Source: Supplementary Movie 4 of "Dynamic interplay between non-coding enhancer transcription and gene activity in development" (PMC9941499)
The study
The authors film living Drosophila embryos to see RNA production from a reporter gene and non-coding transcription at its enhancer at the same time, nucleus by nucleus, and test how the two relate.

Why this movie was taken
It compares two synthetic reporter loci, each with an MS2-tagged yellow gene and a sna shadow enhancer with a PP7-tagged transcription unit next to it. In the top row (Inward) PP7 transcription runs into the enhancer; in the bottom row (Outward) the unit is inverted and transcription runs away from it. Left panels: PP7 (mCherry-PCP, magenta). Right panels: MS2 (MCP-GFP, green). Dots mark sites of nascent RNA. Grey is His2Av-eBFP2 (nuclei). Ventral view, anterior left; maximum projections of 18 planes, about 16.8 s apart, from entry into nuclear cycle 14; clock 0 to 50 min. Scale bar 30 µm.

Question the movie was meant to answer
Does the direction of transcription relative to the enhancer make any difference to PP7 and MS2 activity, and if so, when and in how many nuclei?

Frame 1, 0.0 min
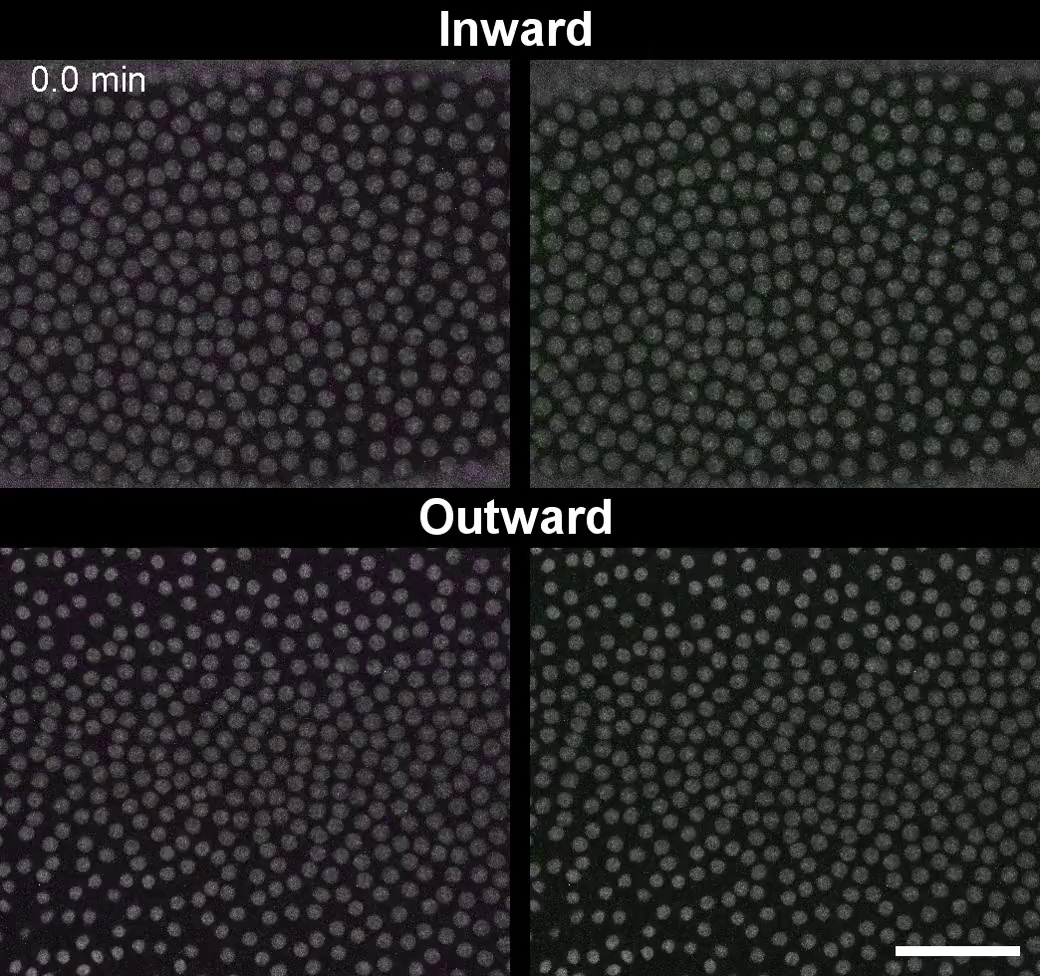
The nuclei here share one cytoplasm beneath the ventral surface of a syncytial embryo, and they have just entered cycle 14, the long interphase in which the zygotic genome is strongly activated and cells form around the nuclei. In this region, Dorsal and Twist are known to drive the sna shadow enhancer. In these loci, the enhancer serves two transcription units: yellow, whose nascent MS2 RNA gathers MCP-GFP, and a neighbouring non-coding unit, whose PP7 RNA gathers mCherry-PCP. Several polymerases on one locus concentrate enough coat protein to form a dot. Inverting the PP7 unit tests whether polymerases running through the enhancer, perhaps by displacing its activators, alter either output compared with polymerases running away.

Both loci are essentially silent now: the nuclei of both embryos carry the histone label, but neither reporter shows convincing transcription dots above scattered speckle. That fits a restart after mitosis, when chromosome condensation stops transcription and nascent RNA is lost. The Outward nuclei are smaller and more compact toward the lateral edges and larger near the middle, so they are probably re-expanding out of step; Inward nuclei look more uniform. Small differences in onset between embryos could therefore reflect cycle timing rather than transcription direction.

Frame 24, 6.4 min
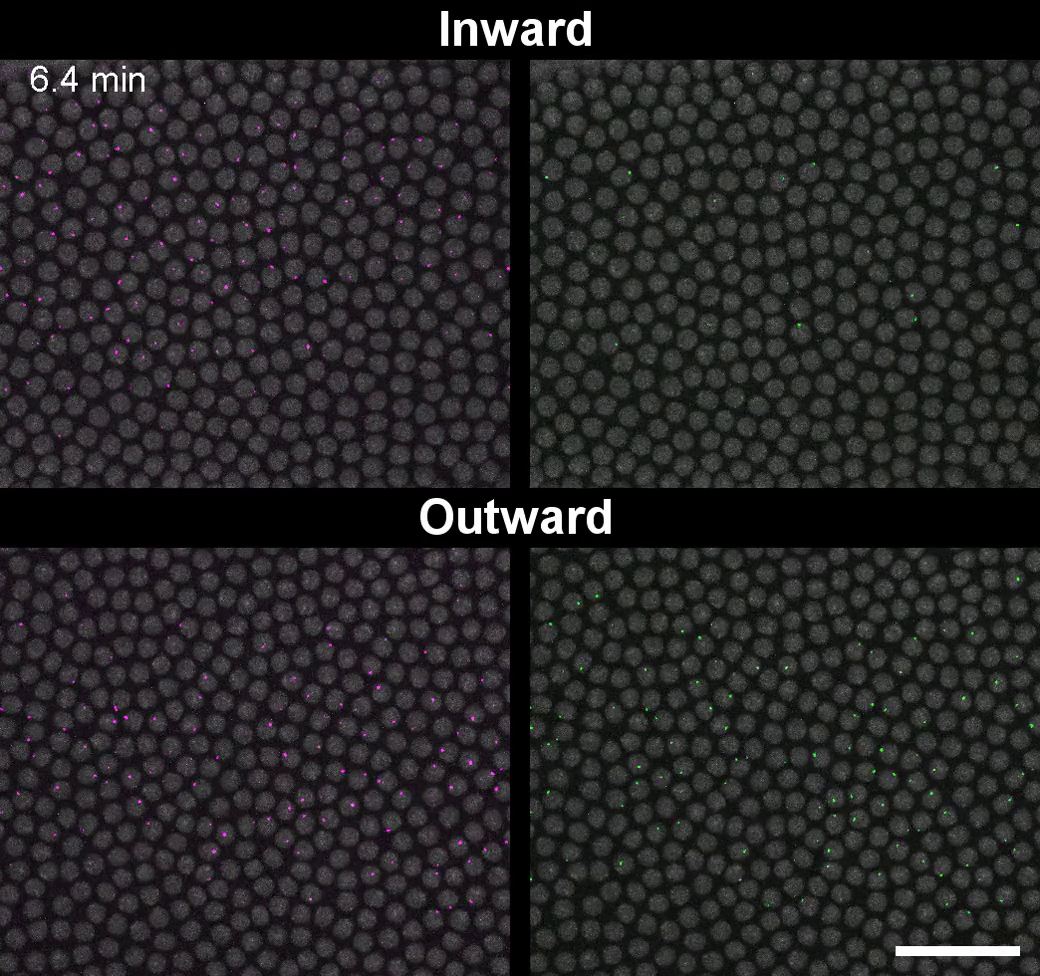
Both loci restart transcription as the nuclei swell and their chromatin decondenses, but the Inward locus activates its non-coding unit while leaving yellow silent in most nuclei. Inward PP7 dots appear by about 2 min and now mark roughly a hundred of some 340 nuclei, while MS2 marks only about thirteen. In the Outward embryo PP7 and MS2 rise together from about 2 to 3 min, with PP7 slightly ahead, and now mark roughly 95 and 75 nuclei. The active nuclei lie mostly in a broad band, sparing one flank in Inward and both edges in Outward, as expected for ventral Dorsal and Twist input.

Cycle timing cannot easily explain the yellow deficit, since the Outward nuclei started more compact yet switched yellow on more widely, and PP7 starts at much the same time in both embryos. Robust Inward PP7 also argues that activators can still engage the enhancer. Polymerases crossing it may therefore hinder its activation of yellow. Simple promoter competition fits less well, because Outward makes as much PP7 and still drives yellow. The block is incomplete: a few Inward nuclei have sustained MS2 dots for three minutes or so.

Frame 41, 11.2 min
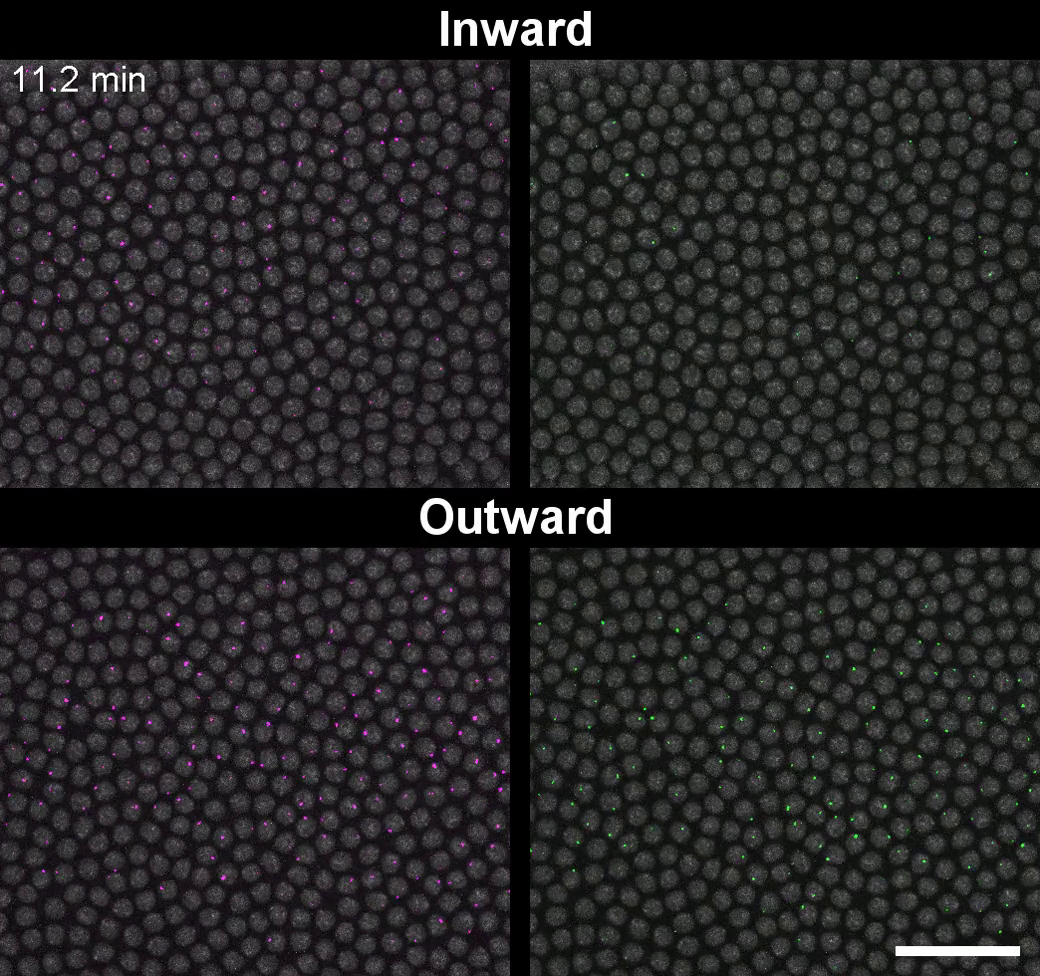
The yellow deficit in the Inward embryo now looks like sustained suppression rather than a late start. Over these five minutes MS2 stays confined to roughly thirteen to twenty nuclei, while Outward rises from about 75 to 120. Most Inward yellow activity turns over: a pair of nuclei active near the middle has gone quiet and others have lit up. At least three nuclei, one anterior, one near the middle and one posterior, nonetheless keep a signal almost throughout, so the locus can sustain firing when it escapes.

Outward PP7 has meanwhile spread and intensified to about 145 nuclei. Inward PP7 peaks near 125 nuclei at about 8 to 10 min and then dims, so it now holds many weaker dots. Polymerases crossing the enhancer may therefore weaken its drive on both promoters, perhaps by disrupting activator clustering, although inverting the unit could also change PP7 promoter strength.

Outward nuclei with MS2 carry PP7 more often than neighbours without MS2, so the two promoters tend to be active together, which weakens strict promoter competition. Inward nuclei show no such tendency, although some show both, so interference lowers the odds of yellow firing without excluding it.

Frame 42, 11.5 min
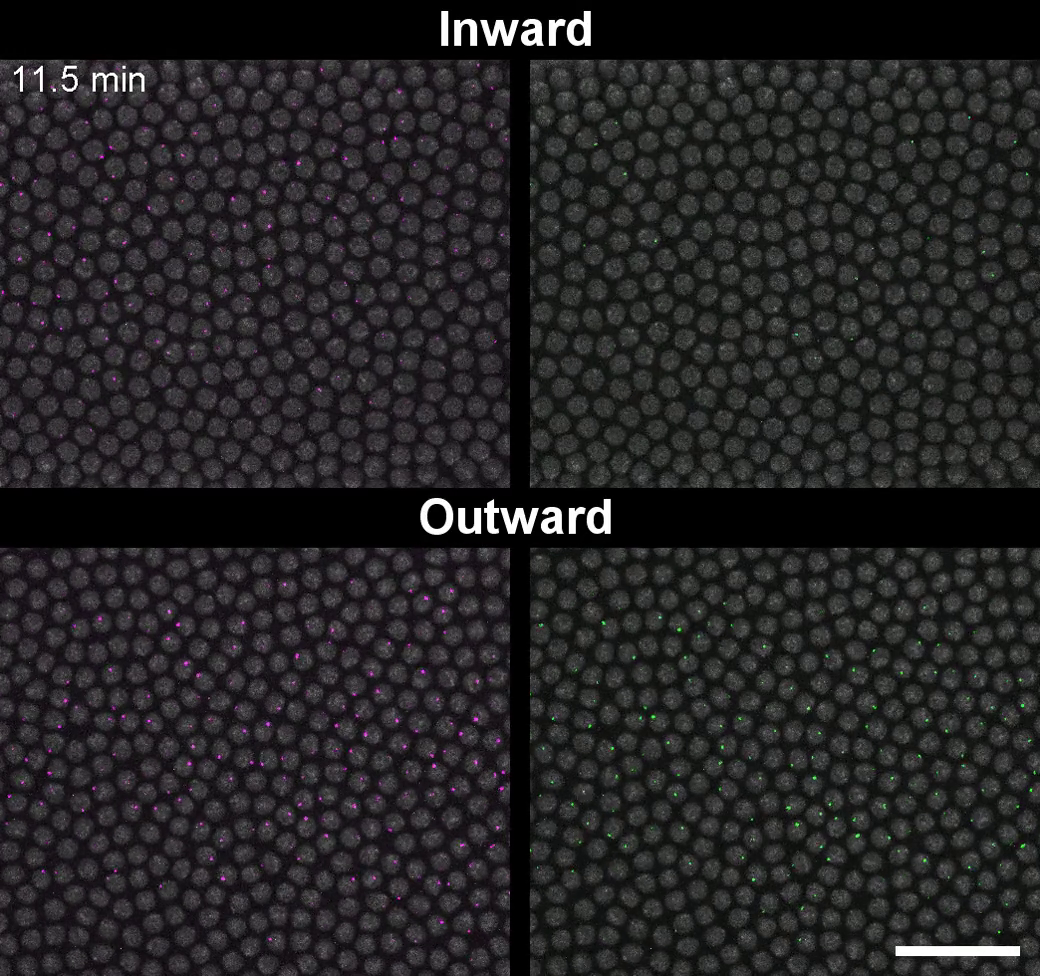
Neither locus changed its transcriptional state over this single 17-second step. Most Outward nuclei keep their PP7 and MS2 dots in place, whereas yellow still fires in only about a dozen Inward nuclei despite widespread PP7 there.

This persistence fits the pace of elongation. In fly embryos, polymerase II covers roughly 1.4 to 3 kb per minute [PMC10283159], so it advances less than 1 kb between frames, and a well-loaded gene should hold its nascent RNA for several frames even if initiation stops. A few weak Inward MS2 dots nonetheless drop out anteriorly while others strengthen or appear. Those loci probably carry few polymerases and hover near the detection limit, although image smoothing could contribute, so I would not count these changes as bursts ending or starting. The directional contrast remains, but this interval cannot show whether Inward yellow bursts are rarer, shorter or weaker.

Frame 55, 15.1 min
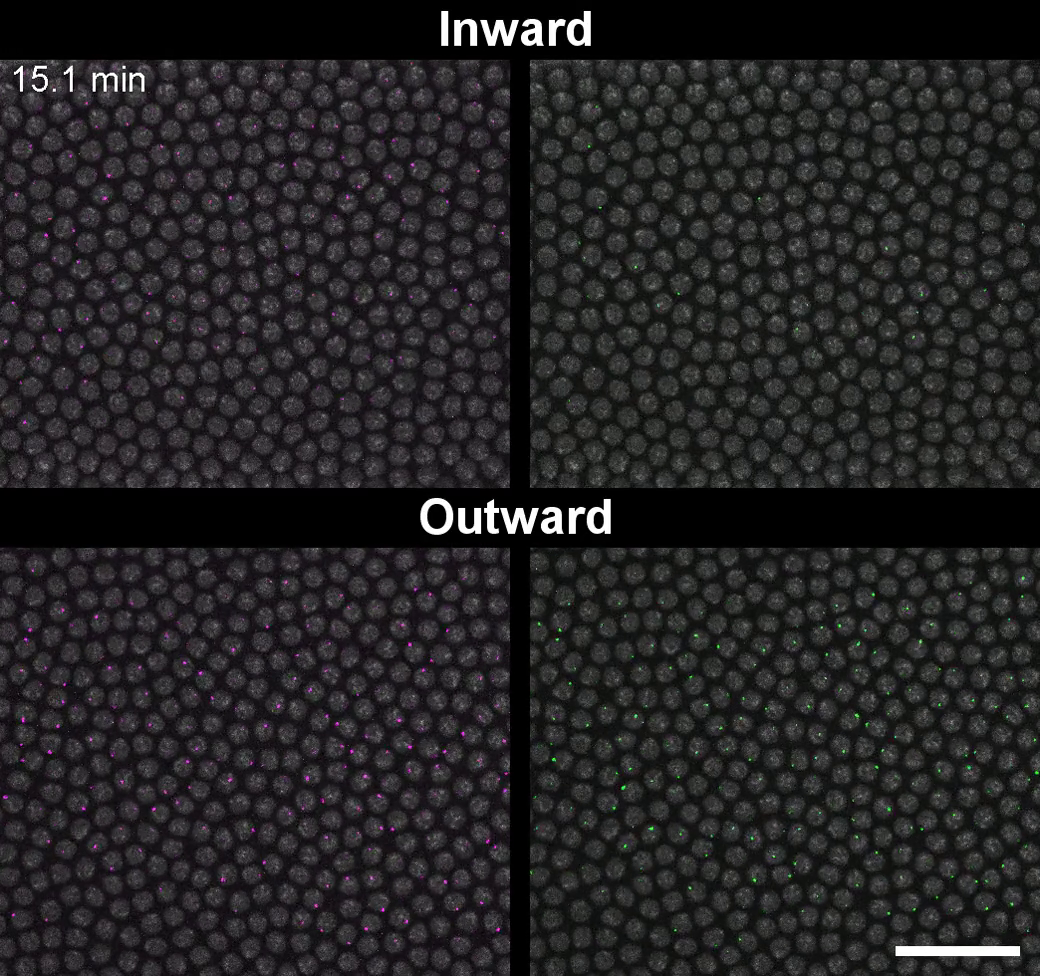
Over these 3.6 minutes both loci keep firing without a population-wide switch, although Inward PP7 slips from about 110 to 90 nuclei. Individual nuclei turn over enough to separate renewed initiation from lingering RNA. In Inward, yellow still fires in only about a dozen nuclei, mostly not the same ones. The anterior nucleus that had fired since about 5.6 min goes quiet by about 13 min, while another anterior nucleus a short distance away lights up and stays on. Two nuclei, one near the middle and one posterior, have instead carried MS2 since about 3 min, dimming and recovering, which outlasts any single round of elongation. So the suppressed promoter is probably reachable in many nuclei but rarely engaged, and when engaged it can occasionally reload for many minutes.

In Outward, some PP7 dots dim gradually but persist, probably through repeated loading of polymerases, while others fade out. Yellow stays active in about 140 nuclei, and activity has edged toward the lateral margins. Many nuclei show PP7 and MS2 together, but some bright dots lack a partner, so the two promoters seem to share an enhancer without bursting in lockstep. Inward PP7 remains widespread but weaker, which still fits reduced enhancer drive on both promoters.

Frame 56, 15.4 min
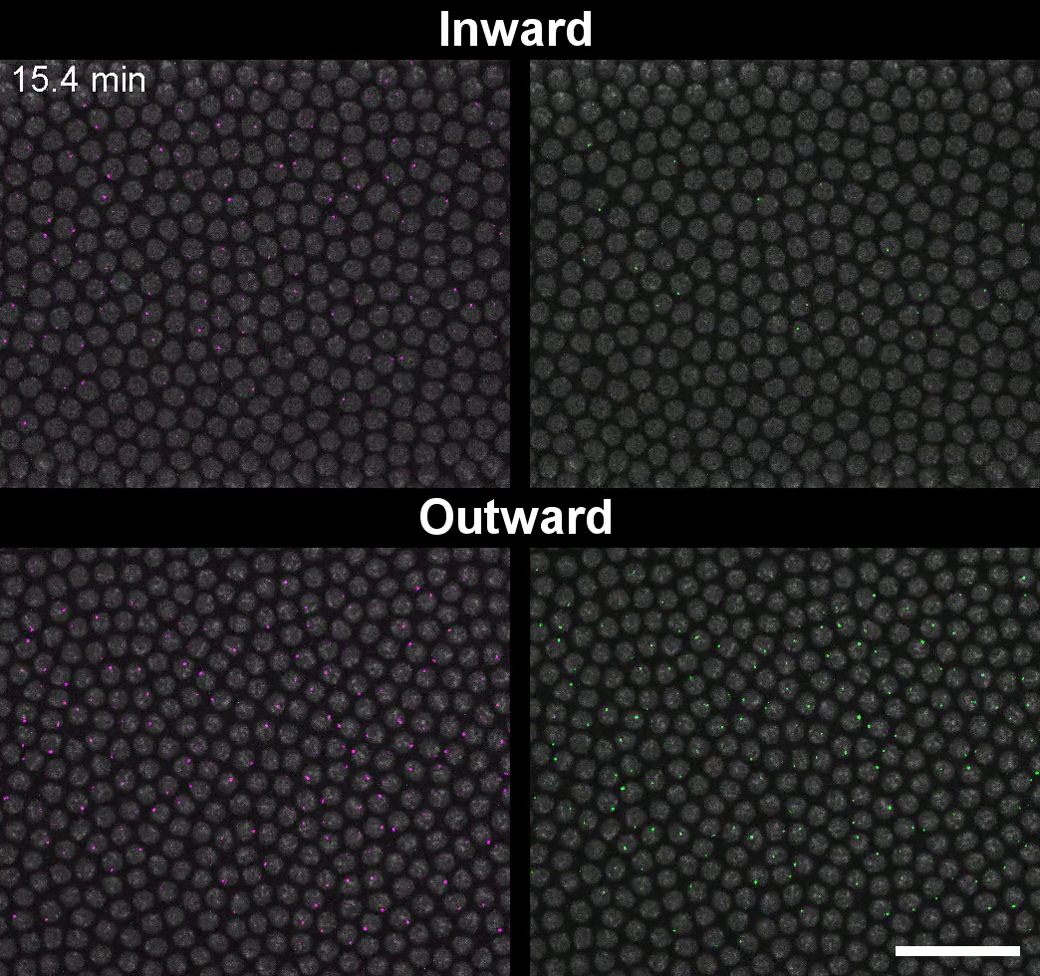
Both loci stay in the same transcriptional state over this single 17-second step, so the directional contrast holds. In Inward, yellow still fires in only about a dozen nuclei, and most of them, including several anterior ones, keep their MS2 dot in the same place. Outward keeps dozens of yellow-active nuclei, with PP7 widespread in both embryos.

Changes at individual Inward loci are small and go both ways. The MS2 dot in a nucleus near the middle brightens slightly, two posterior dots weaken, and a faint one appears anteriorly. The persistent dots are what elongating polymerases would give, since their nascent RNA outlasts one frame. The fluctuations could reflect a few polymerases starting or finishing, but they are too close to flicker to count as bursts beginning or ending. The smoother histone texture in Inward is probably a compression effect, so I would not read it as chromatin remodelling.

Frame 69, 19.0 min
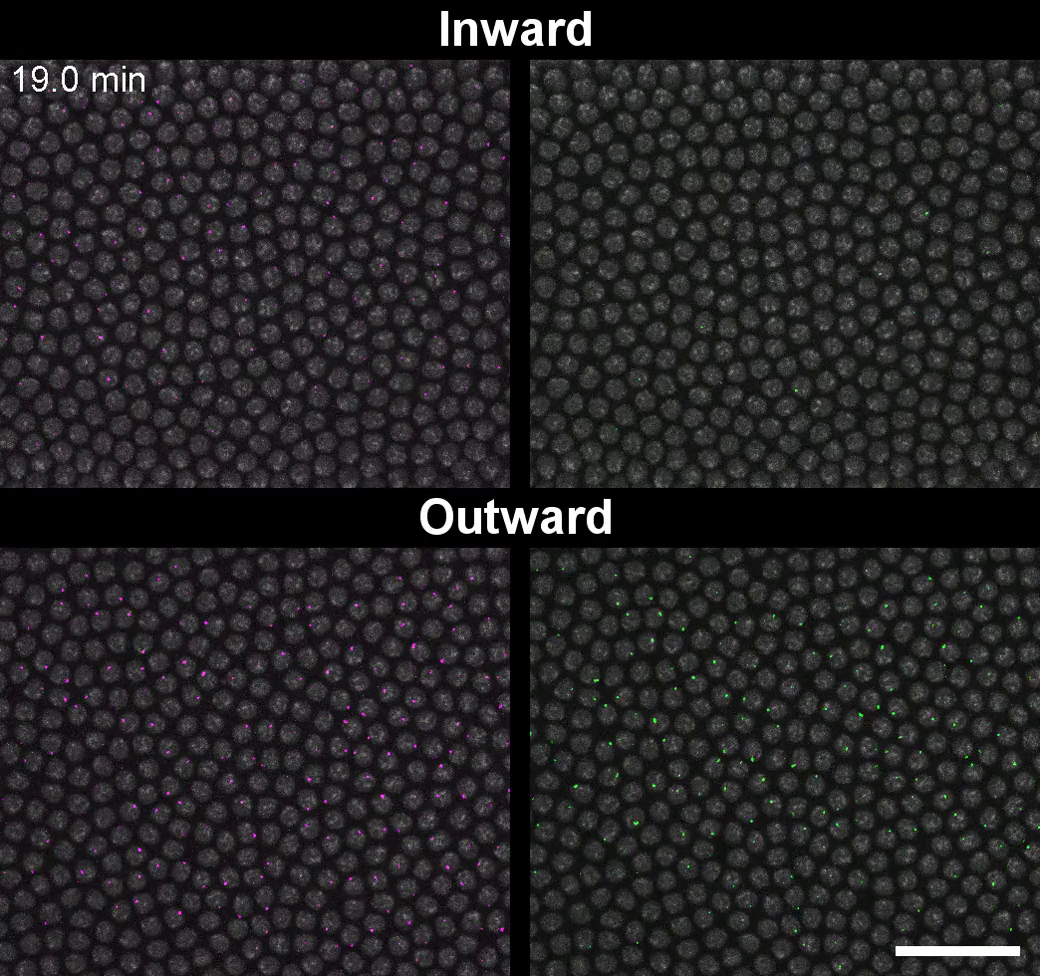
The Inward locus fires yellow in fewer nuclei while its non-coding unit holds steady, and the Outward locus keeps both promoters active, so the directional contrast in yellow has widened. Inward yellow has fallen from about a dozen clearly active nuclei to roughly six to eight. The anterior group has gone mostly quiet, and the middle and posterior nuclei that had fired since about 3 min stopped at about 16 to 17 min. One nucleus toward the quieter flank nonetheless lit up and has held its MS2 dot for nearly two minutes, so new firing is still possible.

Inward PP7 still marks about 90 nuclei with little change in brightness, so yellow falls without a matching loss of non-coding transcription. Simple promoter competition would predict stronger PP7 as yellow falls, and a general loss of enhancer activity would predict weaker PP7, but neither occurs. Because so few yellow loci are involved, this dip may simply be chance: several bursts ended with few new ones to replace them. Steady PP7 also makes bleaching or a change in depth an unlikely cause.

Outward nuclei still show PP7 in about 150 and yellow in about 135, with individual dots turning over, so that enhancer continues to support both promoters.

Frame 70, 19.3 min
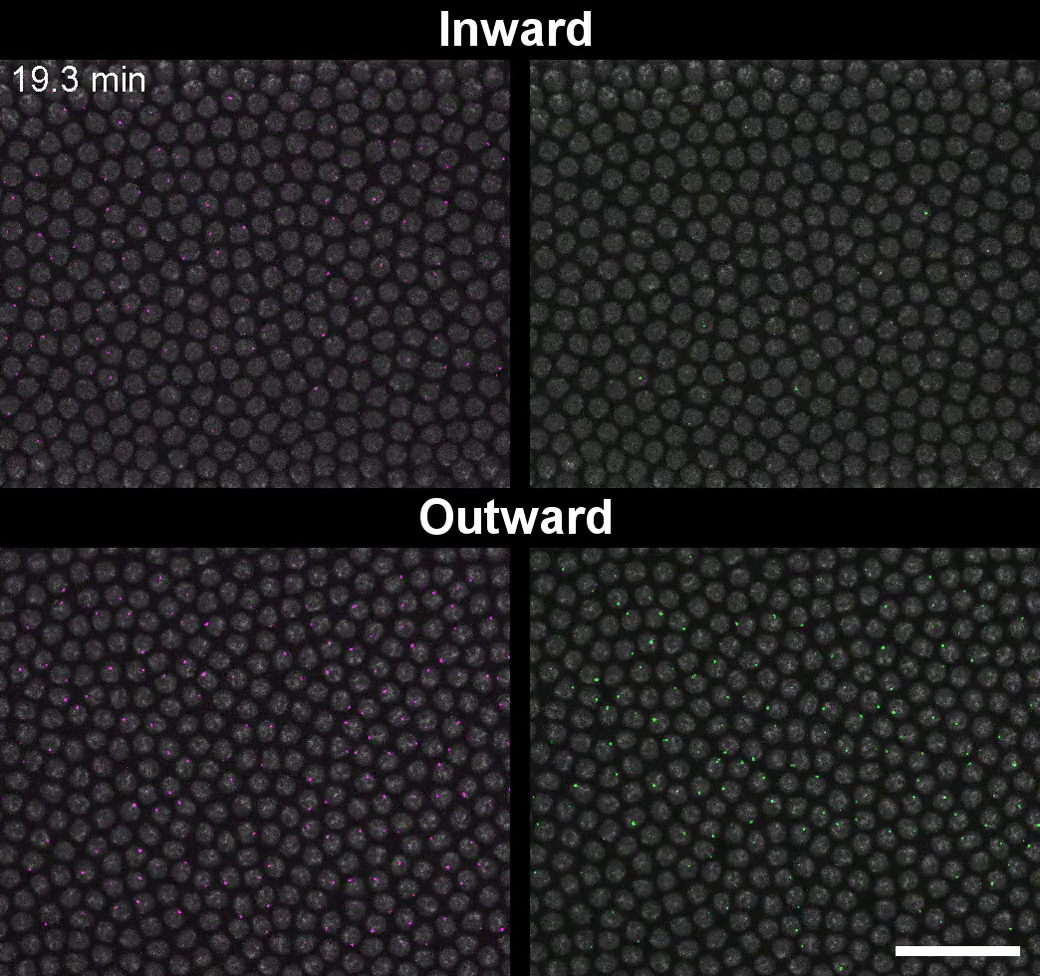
Neither locus changes its overall state over this single 17-second step. Inward yellow remains limited to a handful of nuclei and Inward PP7 stays weak but widespread, while Outward keeps both promoters active in well over a hundred nuclei.

Within Inward, the nucleus toward the quieter flank and another nearer the opposite edge keep their MS2 dots, as expected if nascent RNA on elongating polymerases outlasts one frame. An anterior nucleus that was barely detectable now carries a clearer MS2 dot, whereas a posterior one dims. Inward PP7 also shifts both ways, with some anterior dots fading and others near the middle strengthening. These changes probably reflect a few polymerases entering or leaving MS2 or PP7 sequences, or flicker at the detection limit, so they don't establish bursts.

The anterior signal does show that yellow is sparse there rather than shut off. The smoother Inward histone texture again looks like compression, which could also hide the weakest dots.

